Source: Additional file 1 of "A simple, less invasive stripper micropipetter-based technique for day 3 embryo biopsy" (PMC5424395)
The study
The authors compare two ways of taking a blastomere from day 3 human IVF embryos (about 7-8 cells) for preimplantation genetic screening: conventional aspiration with a holding pipette, and their own "S-biopsy", which uses a laser and a Stripper Micropipetter.

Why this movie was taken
To demonstrate the S-biopsy procedure. In the protocol, a 1460 nm laser is aimed at the zona pellucida (the embryo's outer shell) near a selected blastomere and fired in several 300 µs exposures. The whole embryo is drawn into and expelled from a 140 µm capillary in the same medium drop, without a holding pipette or special buffer. No fluorescent marker is described. The opening frame shows a computer monitor in a room, with a magnified embryo image beside software controls; the last is a dark close view of a screen. A running clock is printed at the bottom (0.367 s to 3 min 38.367 s); whether the footage is edited is not stated. No scale is given.

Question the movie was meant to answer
What happens to the zona pellucida and the cells of the embryo during this procedure?

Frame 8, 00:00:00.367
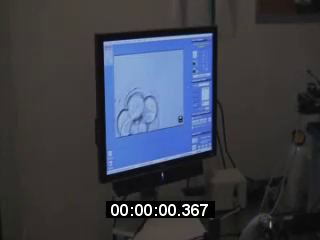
This is a human embryo at cleavage stage, about three days after fertilisation, when the zygote's cytoplasm has been divided among roughly eight blastomeres without overall growth. Around them lies the zona pellucida, an elastic, acellular glycoprotein coat that holds the loosely attached cells together until hatching; a narrow fluid-filled perivitelline space separates coat from cells. In human embryos, E-cadherin-based compaction usually begins around or after the eight-cell stage. Before it, blastomeres adhere weakly, so one can be removed for genetic testing, and the remaining cells can often compensate for its loss. The procedure will test whether a zona opened by local laser heating, followed by flow and squeezing in a capillary, can release a cell while the others stay intact.

At present the embryo appears uncompacted: several blastomeres keep smooth, rounded outlines with deep clefts between them, and their contents look pale, without obvious darkening or collapse. The zona shows as faint curved lines outside the uppermost blastomere and beside its neighbour, with no clear breach in the visible part. Because the embryo is cut off by the edge of the imaging window, neither its full cell number nor the integrity of the whole zona can be judged.

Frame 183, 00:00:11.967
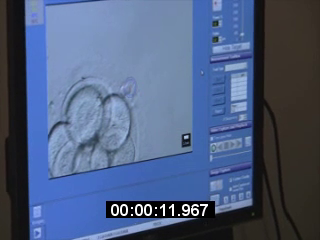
The laser is probably already altering the zona, starting in the coat right beside the smaller of the two upper blastomeres. The target ring first touches that cell's edge, and at about 6.4 s a refractile spot appears within it in under half a second and stays, while the embryo hardly moves. As the embryo is then shifted so that the ring slides outward, a second abrupt change appears within the ring at about 10.8 s. Persistent changes confined to the target fit pulses that melt the glycoprotein network, rather than debris or a change of focus. The flash itself is not seen, and no clear gap is resolved.

Water absorbs strongly near 1460 nm, so each pulse heats a tiny volume without contact. The heat falls off steeply with distance, and users of similar lasers are advised to keep a safe distance from the nearest blastomere (PMC8534476). Here the first spot lies close to the membrane, yet the cell keeps its smooth outline, granular cytoplasm and deep clefts, so neither lysis nor shrinkage has begun. Sublethal heating would not be visible.

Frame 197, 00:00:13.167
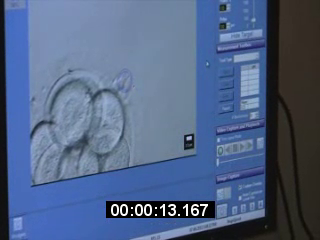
The embryo does not visibly respond over this 1.2 s. The refractile patch left by the earlier changes persists on the side of the target ring nearest the smaller upper blastomere, without widening into a recognisable gap. A vapour bubble or heat-driven flow from a pulse this short would be expected to vanish within a fraction of a second, so the patch is a lasting structure, most likely locally altered zona.

The two upper blastomeres keep their contours, their cleft and their positions relative to each other; their apparent enlargement comes from the camera view, not swelling. Nothing bulges toward the target. That fits a coat still closed here, but even an opened zona need not expel a cell, because a blastomere held by its neighbours, with little pressure behind it, would probably stay put until flow or squeezing pushed it out. The absence of rapid swelling or cytoplasmic leakage argues against gross membrane rupture so far.

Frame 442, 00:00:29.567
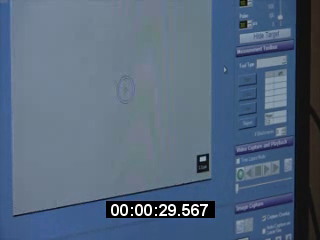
The zona opening is probably being extended back toward the chosen blastomere. Until about 19 s the target ring lies on the outer coat, with the refractile patch between it and the cell. The embryo is then repositioned, so that by 22 s the ring crosses the treated patch and overlaps the cell's edge. At about 25.6 s, with the embryo still, a new refractile line appears abruptly within the ring and persists, as expected from another pulse melting glycoprotein. The coat there is now visibly disturbed, but no clean-edged gap is resolved, so a full breach is inferred.

The safety margin for the membrane is small, yet that blastomere keeps its rounded outline, granular cytoplasm and cleft with its neighbour through 28.8 s. It neither collapses nor bulges outward, arguing against gross lysis or pressure-driven extrusion, though not against sublethal heat stress.

At about 29.2 s the whole cell cluster appears faintly and smaller as the view fades, which fits a change to a lower-power objective rather than removal or disintegration of the embryo.

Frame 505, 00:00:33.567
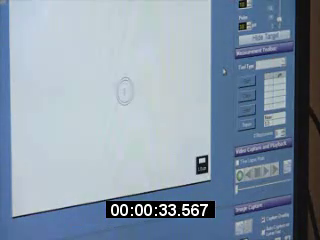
The embryo stays out of view for these four seconds, so neither the zona nor any blastomere can be assessed. The field goes fully dark and bright again twice, as expected if the light path is interrupted while objectives are swapped. This is not a response of the embryo, which has probably stayed in its drop while the optics changed.

No cell, zona fragment or cytoplasmic debris appears when the field is bright, but an empty or unfocused view cannot show that the embryo is intact. A wider view would allow either the next handling step or a search for another embryo; neither is visible yet. Meanwhile, heat from the pulses would have dissipated long ago, whereas any loss of zona glycoprotein would persist, because the coat is acellular and a cleavage-stage embryo is not known to rebuild it. An opening, if complete, should therefore still be there when flow is applied.

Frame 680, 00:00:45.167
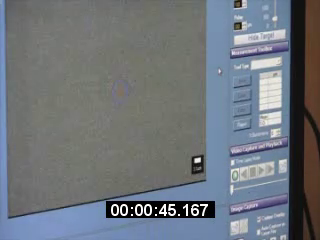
The treated embryo is probably left behind and another embryo brought to the target. In the wide view, at 34 s a blurred, streaked body lies beside the target, near where the treated embryo had been. The view then sweeps away, the field is empty at about 35 s, and streaked bodies pass until one settles at the target by 38.4 s. By 40.4 to 41.2 s it sharpens into a compact cluster of several rounded cells within a pale coat, so the streaked form is an out-of-focus embryo. Because the field emptied in between, this is probably a different embryo, though a return to the first cannot be excluded.

After dark intervals that fit changes of objective, an intermediate view at 44.4 s shows rounded blastomeres with clear clefts inside a broad zona, uncompacted and without collapse. Only part of this embryo is in the field, so neither its full cell number nor the integrity of its coat can be judged.

No capillary is recognisable and no cell is released, so the flow step has not begun.

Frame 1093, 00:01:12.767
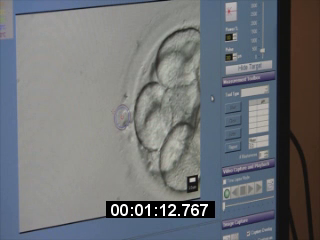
The laser has probably begun to alter the zona beside the left blastomere of this embryo. Around 50 to 54 s the whole cluster is visible as at least six blastomeres with smooth outlines and deep clefts, uncompacted inside a broad zona. Small bodies between the left and lower cells are probably cytoplasmic fragments, which human embryos commonly shed during cleavage.

From 59 s the target ring spans the coat and touches the left blastomere, where the perivitelline space looks narrow, leaving little fluid to buffer that cell from heat. The coat within the ring stays plain until 1:08.4. By 1:08.8 an oval refractile spot has appeared there, while the embryo shifts only slightly, and it persists. That is what a pulse melting glycoprotein should leave; the dark specks nearby were attached beforehand. The embryo is then moved so that by 1:12.8 the ring lies farther out, with the refractile patch at its inner side. No clear gap is resolved.

The adjacent blastomere does not bulge, shrink or leak, so it shows no gross rupture despite treatment beginning close to its membrane.

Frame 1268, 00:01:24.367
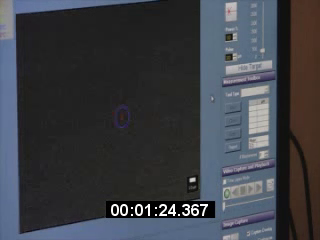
The zona beside the left blastomere is probably now breached, by treatment that starts near the cell, extends outward and returns inward. With the target ring on the outer coat from about 1:13.6 to 1:15.2, the coat treated earlier is exposed as a pale notch between two refractile walls, reaching toward the cell's edge. The embryo is then shifted so that the ring again touches the cell, and at 1:21.2, with the embryo still, a new curved refractile line appears abruptly within it and persists. This fits another pulse. The line could be remaining zona or an edge of the opening, so a complete breach is likely but not proven.

The blastomere keeps its smooth outline, granular contents and clefts, without collapsing or bulging into the notch. Little pressure therefore seems to push it outward, and its membrane shows no gross rupture, although sublethal heating remains possible. From 1:23.6 to 1:24.0 a lower-power view shows the whole embryo, still uncompacted, with all visible blastomeres smoothly outlined inside the zona. The field then goes dark, probably from another optical change.

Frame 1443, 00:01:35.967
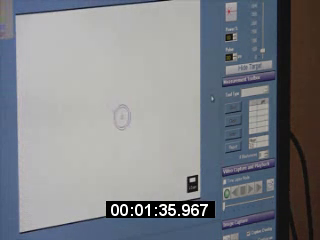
The embryo that comes into view around 32 to 34 s past the minute is whole and uncompacted: once focused, it shows several rounded blastomeres inside a zona that still holds them together as one compact unit. Its blurred form two seconds earlier has the same streaked look as the body that sharpened into an embryo near 40 s.

This is probably not the embryo just targeted. The wide field is empty for about four seconds, and the embryo then arrives beside the target at 1:31.6, suggesting stage travel to another embryo for zona opening. The change of embryo suggested before the previous treatment has the same pattern, so the notes are probably following several embryos.

Bright material on its coat near the target could be debris or zona, and a small breach would not be resolved here. No blastomere is released, and no capillary is seen. The field then turns pale and empty, probably another optical change, leaving the embryo's response unreadable.

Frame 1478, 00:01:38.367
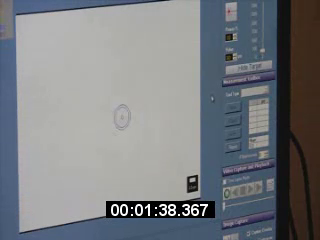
The embryo shows no readable response in these 2.4 s, because neither blastomeres nor zona can be seen. The empty field goes dark and bright again twice, the same sequence as around 30 to 33 s, so this is most likely another change of objective rather than anything the embryo or the laser did. With no travelling structure in view, the embryo may simply lie out of focus near the target where it was last centred, although a shift of the dish cannot be excluded.

Little biological change would be expected in so short a time: cleavage and compaction take from many minutes to hours. Gross lysis after a laser hit could be much faster, but no cell is visible in which to judge it. The absence of cell remnants is therefore not evidence that the embryo is intact, and neither a zona opening nor the capillary step is shown here.

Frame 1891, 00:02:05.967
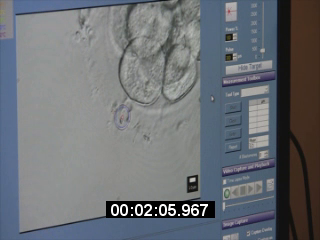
The zona beside the lower left blastomere is probably now being altered by the laser, starting next to the cell and moving outward. By about 1:41 the embryo is back in focus at high power, with at least six rounded, uncompacted blastomeres and many specks around its coat. It is then moved so that from 1:46 the ring overlaps the lower cell's edge, with no clear effect for some 12 s. Between about 1:58.4 and 1:59.2 a refractile spot with a dark, curved edge appears within the ring just outside the cell, while the embryo barely moves, and it persists. This fits a pulse melting glycoprotein. Nearby dark specks were present before and simply shift into the ring as the embryo is moved, so they are not evidence of ablation. By 2:06 the ring lies farther out, leaving a refractile patch between it and the cell, but a full-thickness hole is not resolved.

The adjacent cell keeps its smooth outline, granular cytoplasm and contact with its neighbours, and it neither leaks nor bulges outward. Starting close to the membrane leaves little thermal margin, so gross rupture is unlikely, but sublethal heating cannot be excluded. Retreating outward puts later pulses farther from the cell.

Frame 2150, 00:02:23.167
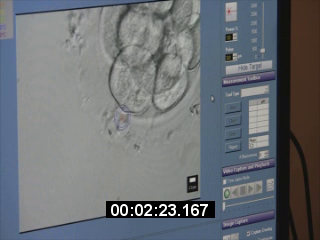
The zona beside the lower left blastomere is probably being opened first at its outer face and then back toward the cell, completing work begun next to the membrane. At about 2:09.2, with the ring on the outer coat and the embryo still, the material around a dark speck darkens abruptly and stays changed, which fits a pulse. The embryo is then shifted so that from 2:12 the ring spans the inner zona and reaches the cell's edge. At about 2:20.4 to 2:20.8 another abrupt change appears just outside the cell, leaving a new dark, curved edge that persists. These sites suggest treatment on both sides of the coat.

The dark speck and rough refractile patches move with the embryo, so they are attached to the coat or embedded in it rather than lying on the dish. The inner coat's outline is hard to follow within the ring, which hints at a breach without proving one.

The blastomere keeps its smooth outline, granular cytoplasm and cleft, and does not bulge toward the target. Its membrane therefore shows no gross rupture, and little pressure seems to push it outward, though sublethal heating would not be visible here.

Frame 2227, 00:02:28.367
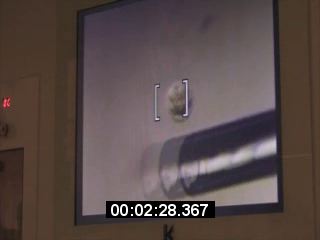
The embryo enters the mechanical stage of the biopsy whole. Just after the last laser aiming, a wider view shows at least six rounded, uncompacted blastomeres with clear clefts, all still inside the zona. The targeted lower left cell is neither collapsed nor extruded, so any opening made so far has not released it by itself. That fits cells held by weak adhesion with little outward pressure, although a small breach would not be resolved.

The scene then dissolves to another screen, so the footage is edited: the time skipped is unknown, and this may not be the same embryo. Here the embryo is one compact, granular body, and by 2:28.4 the capillary tip lies beside it, the first time it is seen.

The embryo has not been drawn in. A zona-enclosed human embryo is typically about as wide as the stated 140 µm bore, so passage would probably squeeze the zona and, together with flow shear, push a loosely attached blastomere through the opening.

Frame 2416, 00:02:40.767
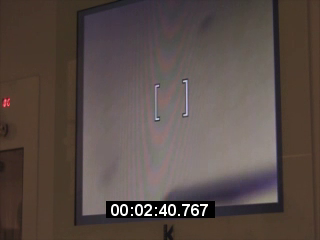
The embryo is being moved by the capillary, but has not visibly given up a blastomere. At 2:29.6 the capillary mouth overlaps the embryo's edge; 0.4 s later the capillary is out of view and the embryo lies about its own width away. By 2:30.4 it is back near the target, blurred and opposite the mouth, and by 2:31.2 it has been displaced again. Such abrupt jumps fit flow at the mouth and probably one or more rounds of aspiration and expulsion, although no embryo is seen inside the lumen and stage movement could contribute.

From 2:32.8 to 2:36.4 the embryo rests away from the target with several rounded cells in a distinct zona. No free cell lies beside it, and neither collapse nor lysis is evident, though a small zona gap would not be resolved. If it did pass through the capillary, passage alone was not enough: the cells may have turned or slid within the coat without reaching the opening.

The embryo then blurs and is out of the field by 2:37.2. The capillary tip crosses the edge of the field at 2:38, and its blurred return at 2:40.8 suggests another approach.

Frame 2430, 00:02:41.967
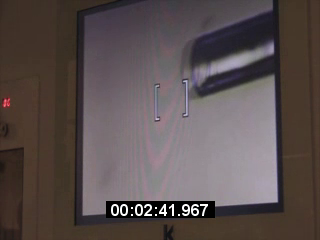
The embryo is still out of view, so no blastomere release or zona deformation can be read in these 1.2 s. The capillary is being repositioned: its blurred shaft sweeps across the field in under a second and comes into focus with its mouth close to the target. The two tips seen at 2:41.6 are probably one moving tip caught in blended video frames. This supports the earlier reading of a new approach.

Whether the embryo is already inside cannot be decided. No rounded cells or zona outline show in the lumen, but the curved wall refracts light so strongly that only a narrow bright strip is clear, and the fine curved lines at the mouth could be its rim or a fluid interface. No free blastomere or cell debris lies in the visible medium. Moving the tip stirs the drop, but the shear and squeezing expected to push out a weakly attached cell would come mainly during aspiration and expulsion, neither of which is shown here.

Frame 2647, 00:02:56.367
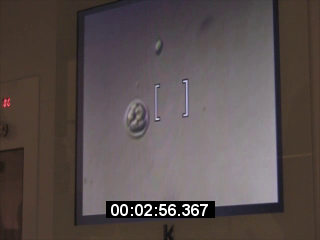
The embryo has probably released one blastomere through its opened zona, after more than one expulsion. At 2:42.4 it is caught at the capillary mouth, partly in front of it and blurred, and by 2:42.8 it lies clear of the tip as one compact body with no free cell. The embryo was therefore inside the capillary, or just within its mouth. It is out of sight at 2:43.2, back by 2:43.6, and at 2:44.4 the mouth approaches it again. By 2:45.2, with the capillary drawn back, a small, smooth, oval body lies free, well clear of the embryo. The two then travel together with nearly constant spacing, so the stage is carrying them.

The body is roughly 40% of the zona's diameter in its long axis and less across, plausible for a day 3 blastomere, although a large cytoplasmic fragment remains possible and no nucleus is resolved. Its smooth outline argues against lysis. Squeezing and shear probably pushed the weakly adherent cell through the gap within the last 0.8 s, but its exit is not shown.

The remaining embryo keeps several rounded blastomeres inside an evenly outlined zona, suggesting that the coat recovered elastically and no gross cell rupture occurred. The gap itself is unresolved, and overlap prevents a cell count.

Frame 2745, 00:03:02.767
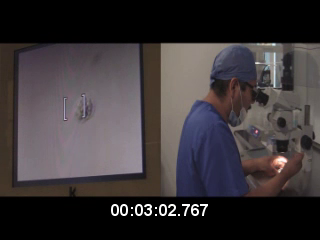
The released body and the embryo look stable after separation: until 3:00.4 the body stays smooth, compact and at a nearly fixed distance from the embryo, whose rounded cells remain inside an evenly outlined zona. A lysed blastomere would be expected to lose contrast or turn ghost-like, so this supports an intact membrane, though a few seconds cannot show viability. The steady gap argues against a taut cytoplasmic bridge or adhesion pulling the two together, although a fine, slack one would not be resolved.

The view then darkens, brightens without any cell in it, and by 3:02.8 a blurred, granular embryo of similar apparent size lies against the target with no free body beside it. This is probably another optical change or a new embryo being brought in, rather than a cell rejoining or dissolving. Its blur hides both zona and cell number. The operator now shown at the microscope, hands in the lit dish, fits hand-held capillary handling, but no aspiration is visible.

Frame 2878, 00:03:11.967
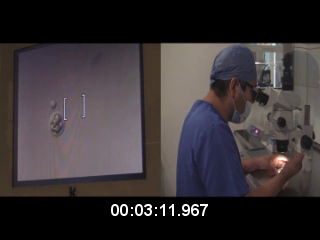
The embryo has probably given up a blastomere through its opened zona, in a second apparent biopsy that links release closely to capillary handling. From 3:02.8 to 3:08.8 it comes into focus as a compact cluster with no free body beside it. At 3:09.2 the capillary mouth covers one side of it, and from 3:09.6 to 3:10.4 it lies whole just off the mouth, still without a free cell. At 3:10.8 the embryo is gone while the mouth stands near its former place, which fits aspiration. At 3:11.2 it reappears, blurred, as the capillary withdraws, and by 3:11.6 a smooth, round body lies separate from it, roughly a third of its width. A large cytoplasmic fragment remains possible.

Separation thus became visible within about 1.2 s, in step with one disappearance and return, unless footage was cut. That speed fits flow and squeezing breaking weak cell contacts, rather than slow spontaneous extrusion. The embryo inside the lumen and the cell's exit are not shown.

The remaining blastomeres stay rounded and clustered within a continuous-looking zona, without gross lysis, though the gap is unresolved. Starting without a free cell favours a different embryo from the previous one, but re-edited footage cannot be excluded.

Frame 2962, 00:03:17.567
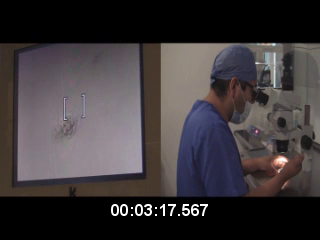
The released body and the embryo stay stable after separation. Until about 3:14.4 the free body keeps its smooth, round outline and its position relative to the embryo, whose rounded blastomeres remain clustered inside the zona. Lysis would probably blur or fade the body, so its membrane seems intact, although about two seconds says little about viability. With both lying still, the flow has evidently subsided. No further cell emerges, which fits release needing capillary flow and squeezing, rather than an opening that keeps losing cells.

By 3:15.6 both have left the view together, as expected from a stage shift, collection or a video cut rather than dissolution. At 3:17.6 a blurred, streaked body with a fainter patch beside it appears near the target. It is probably an embryo moving or out of focus. The patch could be a freed blastomere or a motion-doubled image, so another release cannot be claimed, and neither zona nor cell number is readable.

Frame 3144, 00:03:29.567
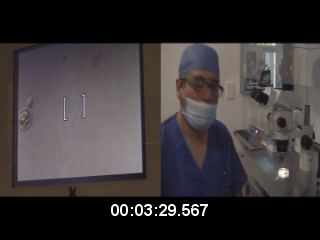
A third embryo handling probably pushes out one blastomere, apparently on the second pass. At 3:19 to 3:21.6 the embryo is a single compact, granular cluster with no free body beside it, so the faint patch at 3:17.6 was probably a motion-doubled image. The capillary appears at 3:21.6, the embryo is out of sight at 3:22.0, and by 3:22.4 it lies more than its own width away, still without a free cell. At 3:23.6 it is out of sight again with the mouth close by, and at 3:24.0 it returns, blurred, farther off. This pattern fits two rounds of aspiration and expulsion, although the embryo is not seen inside the lumen.

At 3:24.8 a blurred body shows at its flank, and by 3:25.2 it lies clear of the zona. By 3:26 it has shifted round the embryo and comes to rest close against the coat as a smooth, slightly oval body. Its size suits a blastomere, but it could be a large fragment. Because it was briefly clear and changed position, it is probably resting there rather than wedged in the opening, though a slack bridge cannot be excluded.

Through 3:29.6 it neither fades nor moves away, and the zona stays rounded around clustered cells, arguing against gross lysis. The breach and the exit itself remain unseen.

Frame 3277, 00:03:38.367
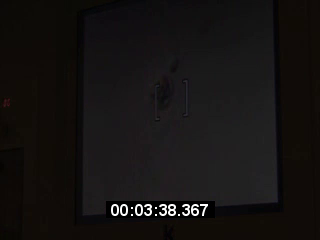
The released body and the embryo remain stable as the stage brings both to the target. Between about 3:32.8 and 3:35 they travel together, with the smooth, slightly oval body keeping its place beside the same part of the zona. Two objects settled on the dish would move the same way, so shared motion does not by itself show attachment, and the body's earlier shift round the embryo favours simple resting against the coat. The body has not faded or swollen by 3:36.8, about 12 seconds after it was first seen, which argues against rapid lysis if it is a blastomere.

The zona stays rounded around clustered cells, and no second body emerges. The embryo's stronger contrast at the target probably reflects focus, and the final dimming is a video fade rather than cell death.

Overall, laser opening alone did not visibly expel a cell, while separate bodies appeared after capillary handling. That supports flow and squeezing overcoming weak adhesion, but the passage through the zona, nuclei and later viability remain undocumented.

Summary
Day 3 human embryos are clusters of weakly adherent blastomeres held together by an elastic, acellular zona pellucida. Local laser heating should melt an opening in this coat without contact, after which capillary flow and squeezing can push a cell out. The zona beside a chosen blastomere was targeted from about 0:05 to 0:28, 0:59 to 1:23 and 1:46 to 2:23, probably in three embryos. Each time the first lasting change appeared right beside the cell (0:06.4, 1:08.8, 1:59.2); the target then moved outward and finally back to the cell's edge, with further abrupt changes at 0:10.8, 0:25.6, 1:21.2, 2:09.2 and 2:20.4. The targeted cells stayed smooth, uncompacted and in place. After an edit at about 2:25, capillary handling began. A free oval body was present by 2:45.2, a round one by 3:11.6, and another oval one by 3:25.2, each probably a blastomere. The remaining cells stayed clustered inside rounded zonae. A given laser target cannot be matched to a given released cell.

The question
Partly answered. The zona is locally altered and probably opened: lasting refractile changes appear within the target in 0.4 to 0.8 s while the embryo hardly moves, and a pale notch reaches toward the cell at 1:13.6 to 1:15.2. The flashes and a full-thickness gap are not resolved. Targeted blastomeres neither bulge, collapse nor leak, so laser exposure alone did not visibly release one. After capillary handling, a single blastomere-sized body appears outside each embryo (2:45.2 to 3:00.4, 3:11.6 to 3:14.8, 3:25.2 to 3:37), while the zona remains rounded around the other cells. Expulsion is seen most directly at 2:42.4, with the embryo at the capillary mouth, and the interval from 3:10.4 to 3:11.6 ties separation most closely to one disappearance and return. Passage through the zona, nuclei, complete cell counts and later viability are not shown.

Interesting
First, release was not automatic. Embryos came away from the capillary whole at 2:42.8 and probably at 3:22.4 before a body appeared on a later pass, and then only one was visible. The opening may have to face the right way, or contacts may need repeated loading. Confidence is moderate, given cuts and overlap. Varying gap size, orientation and number of passes, with E-cadherin imaging, would separate these.

Second, the first lasting change lay close to the blastomere in all three treatments, where heat buffering is least. No gross rupture followed, but sublethal heating cannot be seen. I am fairly confident of the position, but not of any harm. Heat-shock reporters or later development of the neighbouring cells in donated research embryos would test it.

Third, small bodies lay between blastomeres around 0:50 to 0:54, probably cytoplasmic fragments. If the capillary can also expel fragments, some released bodies might lack a nucleus and give failed genetic tests. I am fairly confident of the small bodies, but not that any were expelled. DNA staining of released bodies from donated research embryos would test this.

